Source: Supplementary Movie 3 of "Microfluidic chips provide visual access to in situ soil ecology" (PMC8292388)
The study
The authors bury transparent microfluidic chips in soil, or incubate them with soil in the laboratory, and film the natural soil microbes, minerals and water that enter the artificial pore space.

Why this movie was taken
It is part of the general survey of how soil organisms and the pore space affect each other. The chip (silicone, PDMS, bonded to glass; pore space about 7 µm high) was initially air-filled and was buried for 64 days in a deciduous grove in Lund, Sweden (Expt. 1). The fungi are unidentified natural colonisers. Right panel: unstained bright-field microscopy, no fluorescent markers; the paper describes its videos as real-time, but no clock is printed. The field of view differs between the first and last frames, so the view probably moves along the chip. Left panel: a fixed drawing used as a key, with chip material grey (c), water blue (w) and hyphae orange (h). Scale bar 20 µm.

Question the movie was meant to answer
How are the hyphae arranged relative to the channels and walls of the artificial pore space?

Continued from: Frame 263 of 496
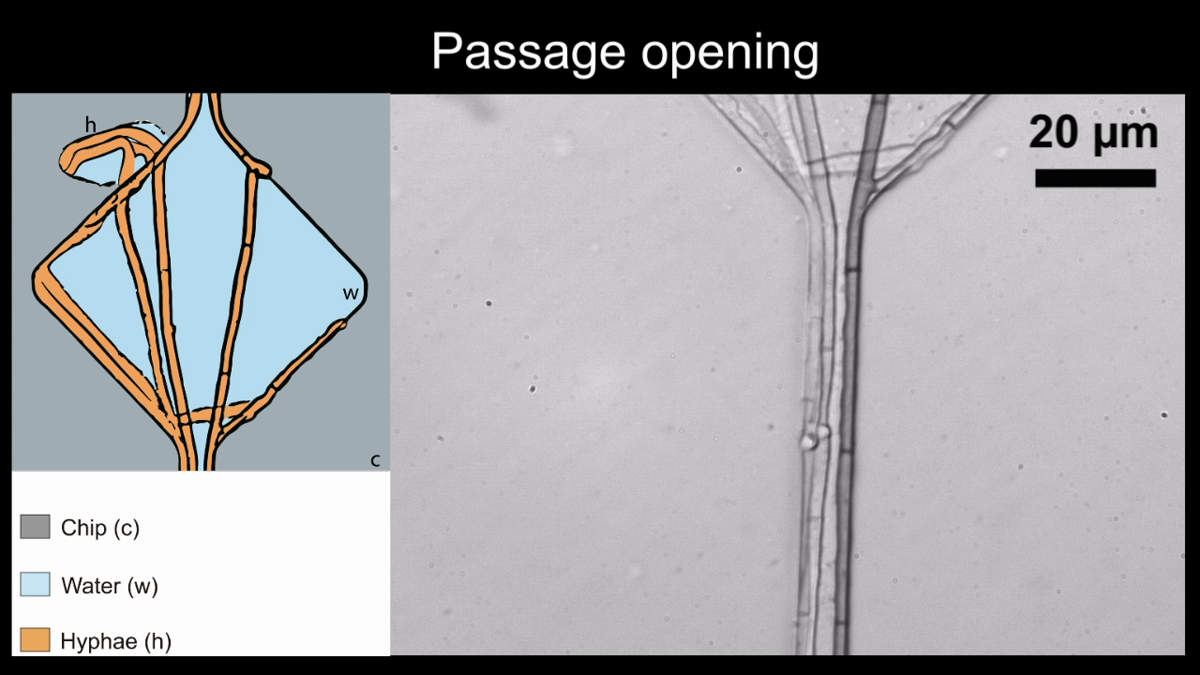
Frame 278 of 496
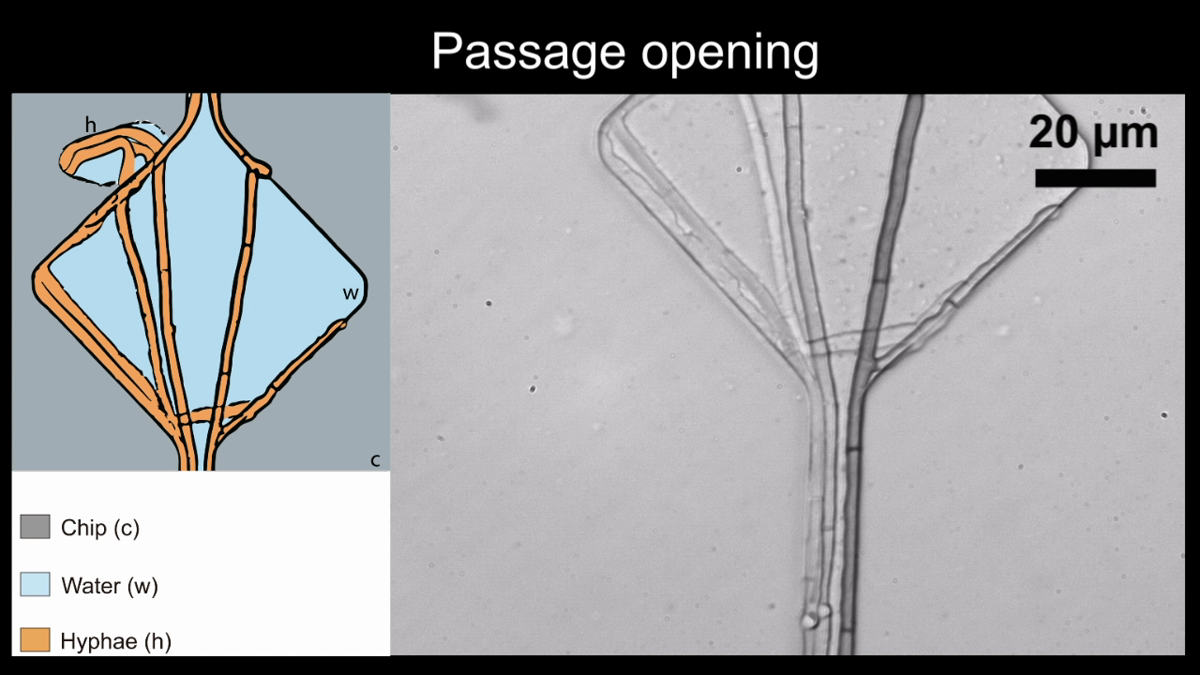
The hyphal network did not visibly grow or rearrange as the view travelled about 30 µm into a diamond-shaped chamber, which shows two ways of using space. The dark hypha and two paler tubes cross the open chamber fairly straight, while other tubes stay along the diverging walls. Leaving the channel therefore does not free every hypha from wall guidance. The dark hypha's first septum in the chamber lies about 28 µm beyond the last in the channel, so its compartment length is similar with and without side walls.

One wall-following tube narrows and seems to end roughly 40 µm from the mouth, just short of the chamber corner, and the wall beyond is bare. It may be a tip that stopped or was still extending too slowly to see. On the opposite side, the pale tubes reach their corner and appear to bend around it.

At the mouth, the wall-following tube's edge joins the side of the dark hypha, as a branch would, and a septum crosses it a short way out. The thin tube that spans the mouth passes across the dark hypha without joining it visibly, then reaches the same wall and runs beside the branch. At least two tubes therefore share this wall near the mouth, and which of them forms the blunt end is uncertain.

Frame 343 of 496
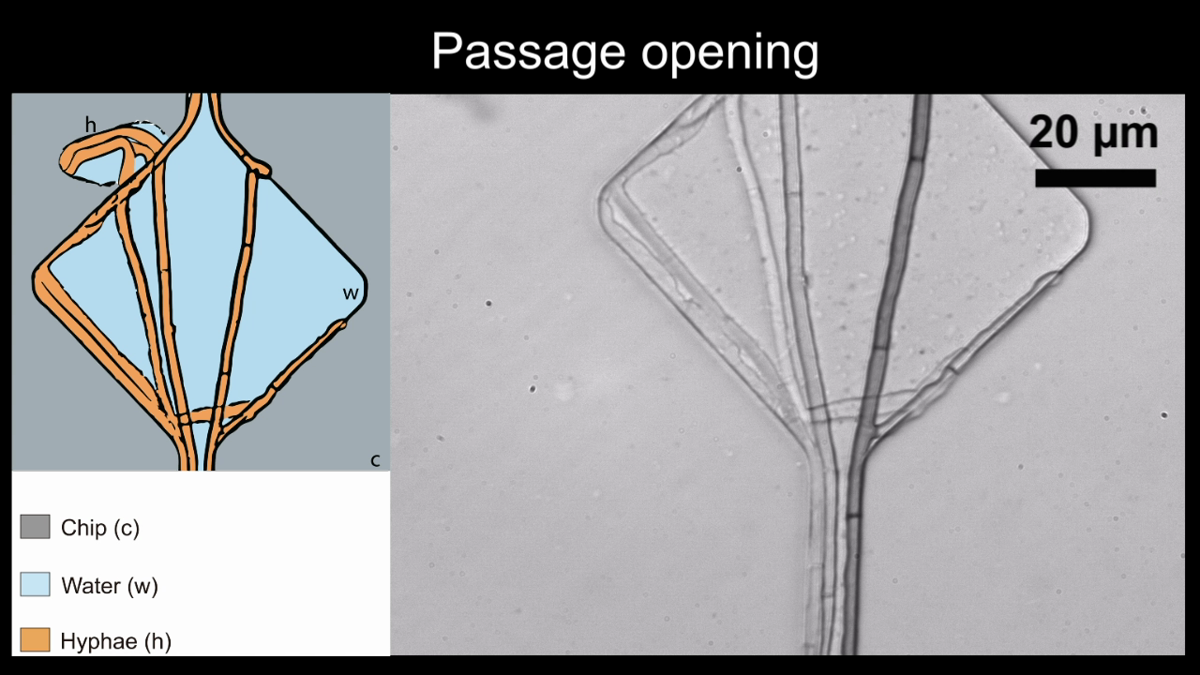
The hyphal network did not visibly grow or rearrange as the view moved about 11 µm further into the chamber, but the corners now show two outcomes for wall-following tubes. On one side, the pale tubes do bend around the rounded corner, and at least one continues along the next wall, as I suspected. Fungal tips in other microfluidic devices often follow walls around bends too wide or smooth to block them.

On the other side, the wall-following tube has a rounded, slightly swollen end just before a corner of similar shape, and the next wall is bare. This supports a real tip rather than a tube leaving focus. Its distance from the cross-wall behind it stayed constant, so no extension is resolved. Since the opposite corner was passable, corner shape alone probably did not stop it; it may have lost supply, gone dormant or still be growing slowly.

The dark hypha's next septum lies about 32 µm on, keeping its compartments regular across open space. The fine specks in the chamber mostly hold their places, so no water flow is evident.

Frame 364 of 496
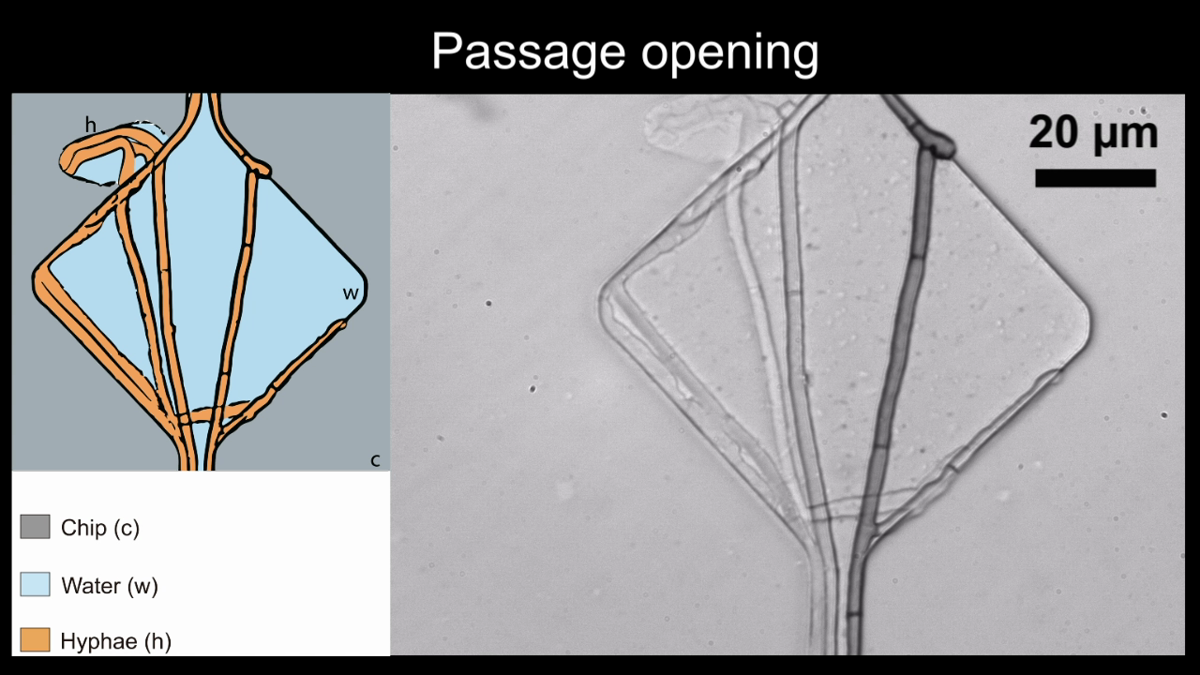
The hyphal network did not visibly grow or rearrange, but the view moved about 16 µm along the chamber to where hyphae meet its far walls, and these contacts differ. The dark hypha crosses to the wall, swells into a knob protruding slightly past the wall line, and bends sharply along the wall toward the next passage. Its last septum lies about 18 µm before the bend, and a dark line also crosses its full width where it meets the knob, so there may be a septum at the turn itself. A second swelling at a wall contact makes contact-induced swelling likelier than a chance wall flaw. Either a tip stalled there and resumed as a side branch, or a wall-following tip branched into the chamber.

On the opposite side, a faint pale loop lies outside the chamber, where the drawing places a hypha and water. This is the strongest sign yet of a hypha entering the silicone–glass seam. In similar chips, some fungi break this bond and grow on between silicone and glass (PMC8163874). Here turgor may have pried the seam open, or the tip may have used an existing gap; the opening itself was not filmed.

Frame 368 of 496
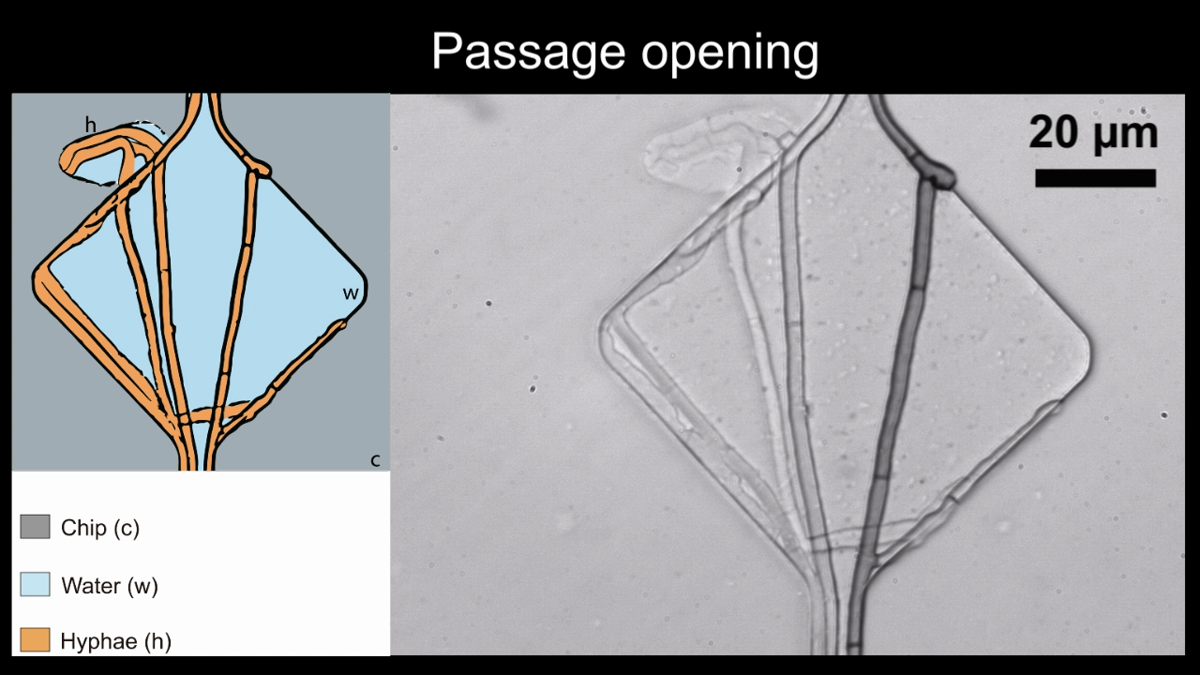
The hyphal network did not visibly grow or rearrange; the view moved about 5 µm further, bringing in the entrance to the next passage. There the dark hypha takes one wall and pale tubes take the other, so tubes that were spread across the chamber or along its sides are gathered onto the walls again as the space narrows.

One pale tube that crosses the chamber seems to take part in both courses. Its inner outline curves smoothly into the passage, while its other outline continues across the wall-following tube to the chip wall, where small angular compartments outside seem to link it to the faint loop. It may branch here, or two tubes may overlap. Either way, this strengthens the case that hyphae occupy space beyond the moulded pore, probably a thin silicone–glass gap. The fainter, broader envelope around the loop fits the drawn water-filled gap, so hyphal entry may also extend the pore space, though no opening was filmed.

A septum now in view crosses the dark hypha about 4 µm past the bend. If the dark line where the crossing part meets the knob is also a septum, the swelling is a short compartment of its own; overlapping wall edges remain possible.

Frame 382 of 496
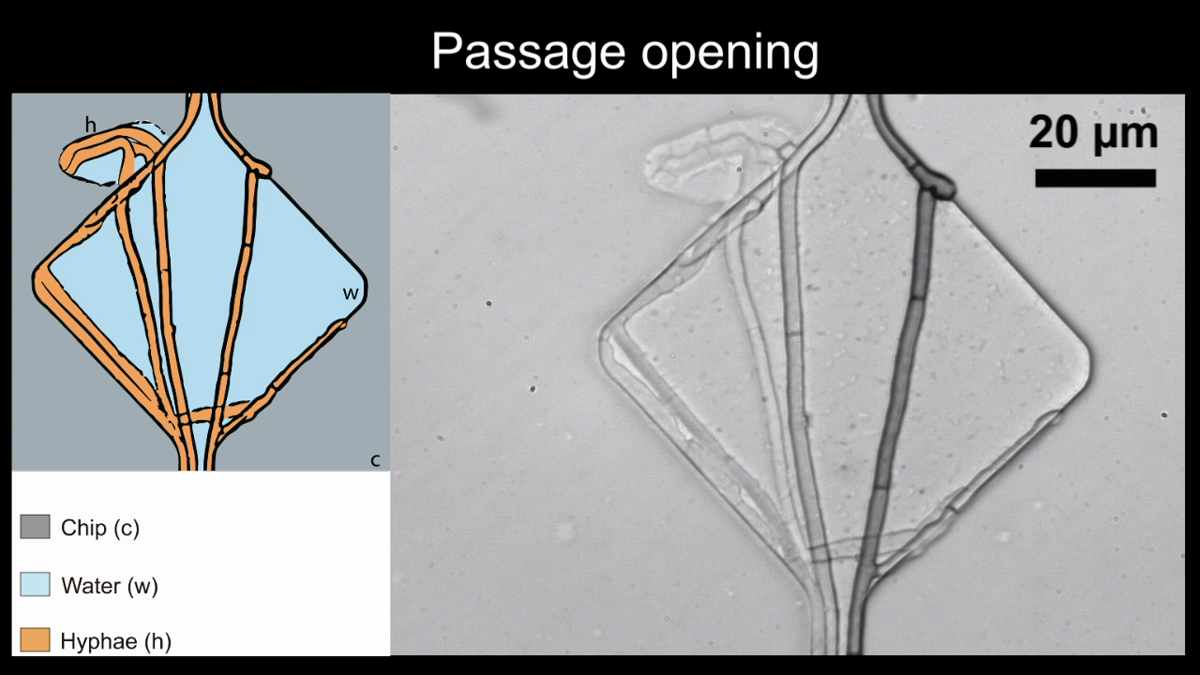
The hyphal network did not visibly grow or rearrange. The view moved only about 2 µm further before settling, with a slight focus change, on the chamber that the drawing depicts.

The shift makes the faint structure outside the wall easier to read: a tube-like outline bends sharply back within a broader, rounded envelope. A hypha confined in a thin gap and turning as it advanced could leave this shape, with the envelope marking where the silicone has lifted and liquid has entered. That fits turgor-driven widening, but a gap already present would look similar.

The dark line between the knob and the crossing hypha persists through the refocus. A septum there is still possible, and would make the knob a short compartment, but overlapping walls could also persist.

Most fine specks in the chamber keep their places relative to the hyphae, without resolved jitter. They are therefore probably attached to the glass, silicone or hyphae rather than freely suspended in the water.

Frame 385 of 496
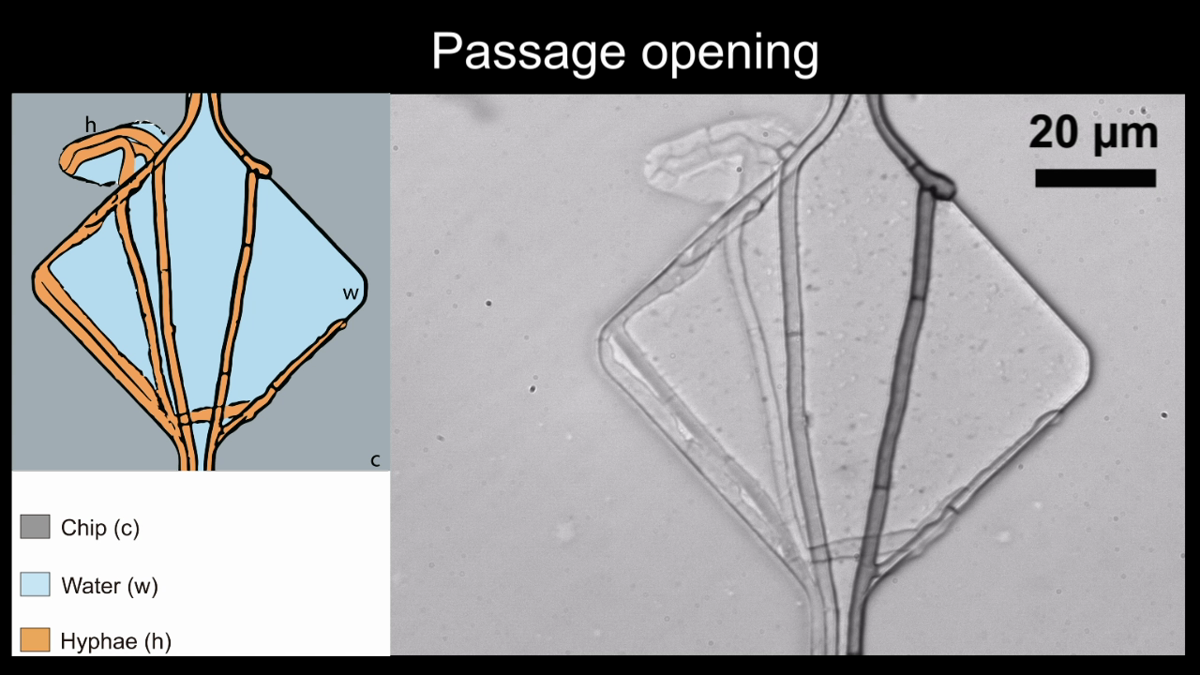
The hyphal network did not visibly change, and with the view now still, this is a direct comparison: the blunt end of the wall-following tube, the knob on the dark hypha, the septa and the folded tube outside the chamber all keep their positions. These few frames last only a fraction of a second if the video runs in real time, far too short to resolve tip growth or slow widening of the gap. The stillness therefore does not show whether the hyphae are alive or whether the opening is still advancing.

The fine specks also stay in place, so no water flow is resolved between the chamber and the gap. The arrangement seen here is best read as the record of earlier growth: tubes along the walls, tubes across the open water, and one apparently beyond the moulded pore. The authors' title and drawing favour active opening of a passage, but this interval does not test it.

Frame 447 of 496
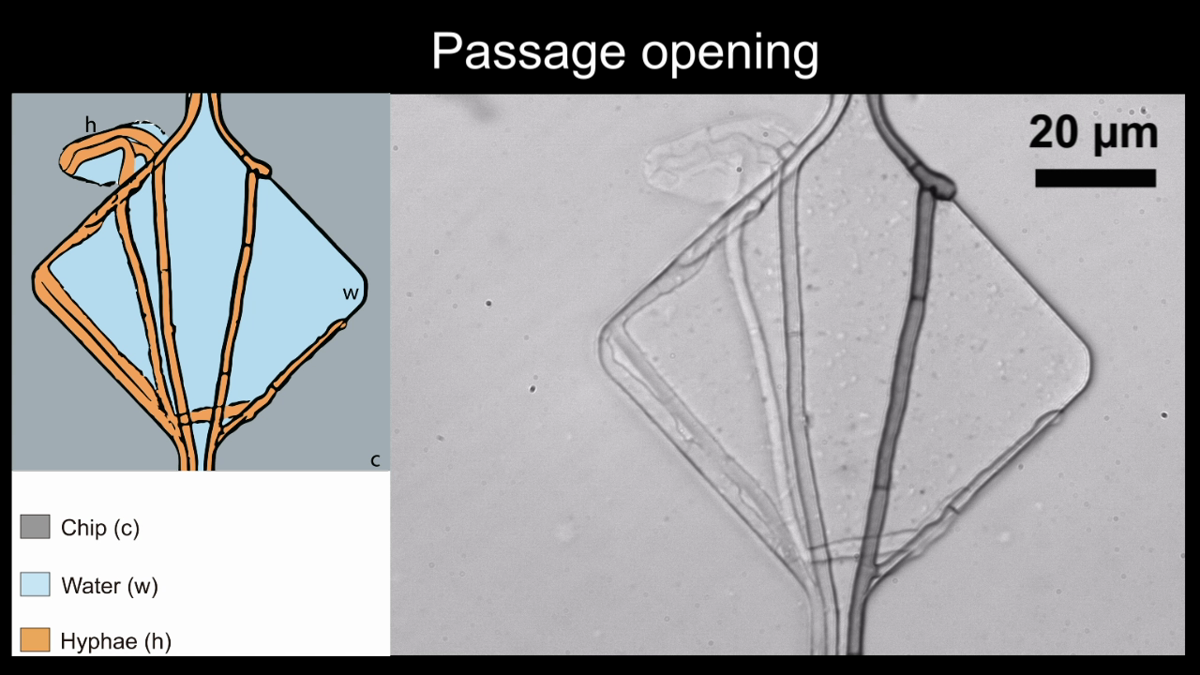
The hyphal network did not visibly grow or rearrange: tips, septa, the knob and the folded tube outside the chamber keep their positions, and no specks drift. If the video is real time, these few seconds are too short to test growth.

A small early refocus does help separate the hyphae. Of the two pale tubes crossing the chamber, the one nearer the loop turns bright inside while its neighbour stays grey. They probably lie at different heights or differ in contents, so even this shallow pore lets hyphae pass over one another. The dark hypha stays dark throughout, which favours real light absorption, perhaps by melanin, over refraction alone.

The brightened tube also reaches the wall at the loop's base, beside a rounded tube end. Two crossing tubes may therefore feed the loop, as drawn. With the refocus the loop loses about 40% of its contrast but the chamber wall only about 15%, which fits a thin structure at one level of the chip, probably the silicone–glass seam.

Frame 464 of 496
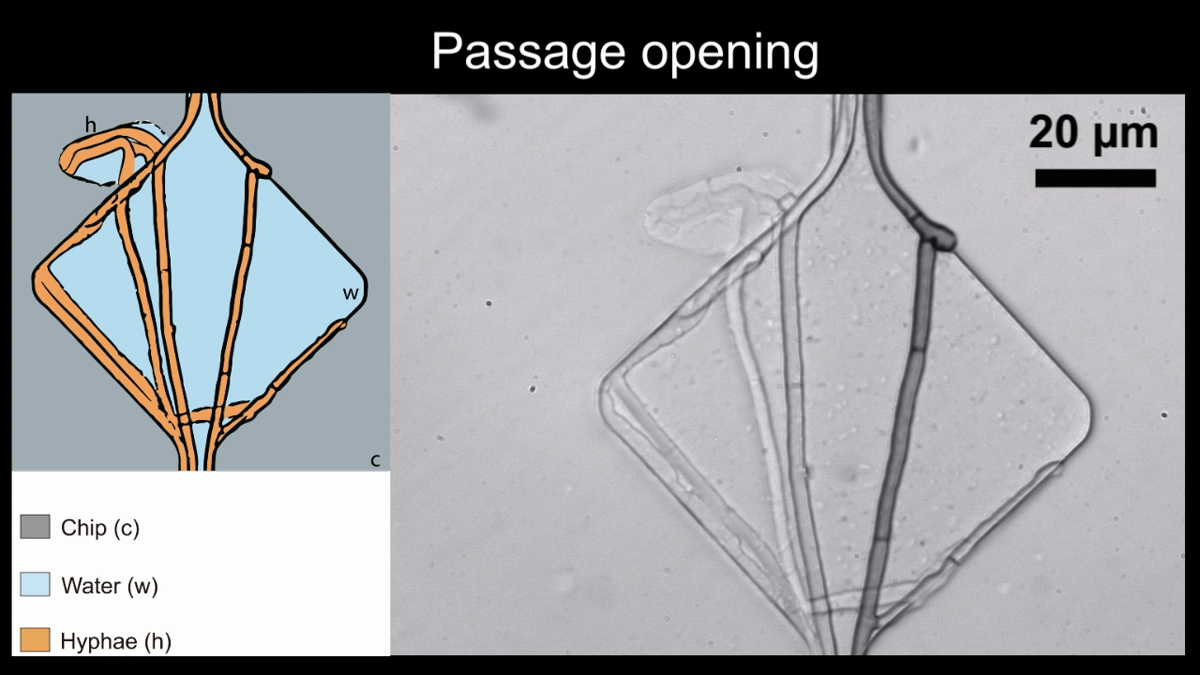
The hyphal network did not visibly grow or rearrange. After a brief hold, the view moved about 8–9 µm toward the next passage, and the folded tube outside the chamber, the hyphae and the specks travelled together, so no water flow is resolved.

More of the passage shows how strongly it regathers the network. The dark hypha and the pale tubes each bend smoothly with their own wall until they run side by side, leaving little open water between them in the roughly 9 µm width. The same order was seen in the first channel, which again favours confinement over attraction between hyphae.

The nearer chamber-crossing tube can now be followed further into the passage: its inner outline forms the inner edge of the pale side, while its other outline still reaches the chip wall beside the base of the loop. This fits a branch point, with one arm entering the passage and another the gap outside. Overlap of two separate tubes remains possible.

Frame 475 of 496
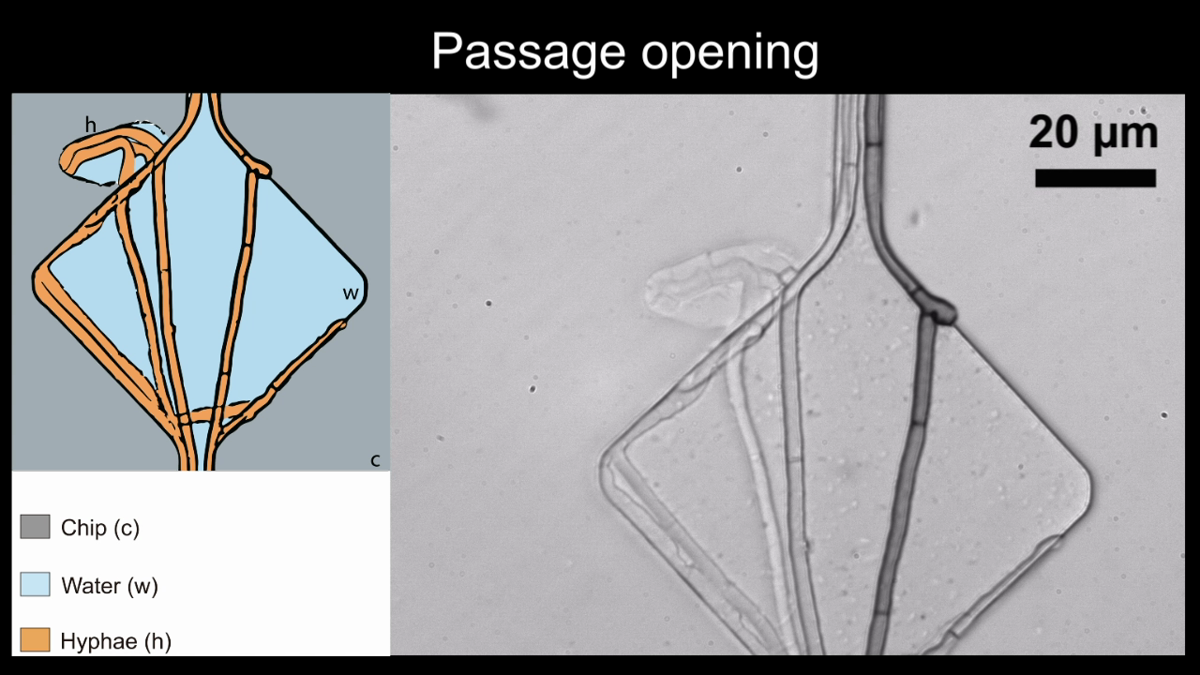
The hyphal network did not visibly grow or rearrange. The view moved about 12 µm further into the next passage, while the hyphae, the folded tube outside the chamber and the chamber specks kept their relative positions, so no water flow is resolved.

The dark hypha shows a new septum in the passage, about 26 µm along the tube from the one just past the knob, so its usual compartment length resumes after the turn. The clear septa on either side of the turn lie about 23 µm apart, which could be one compartment. However, the line where the crossing part meets the knob spans its whole width and is at least as dark as the septum about 18 µm before it. A septum there is therefore likely, which would make the crossing part and the knob separate compartments, as at many hyphal branch bases; an overlapping wall edge is not excluded.

Beside the dark hypha, the pale side of the passage shows more than one lengthwise line, and a septum appears to cross only the inner strip. Both the wall-following and a chamber-crossing pale tube may therefore continue here side by side, although the chip wall could supply the outer line.

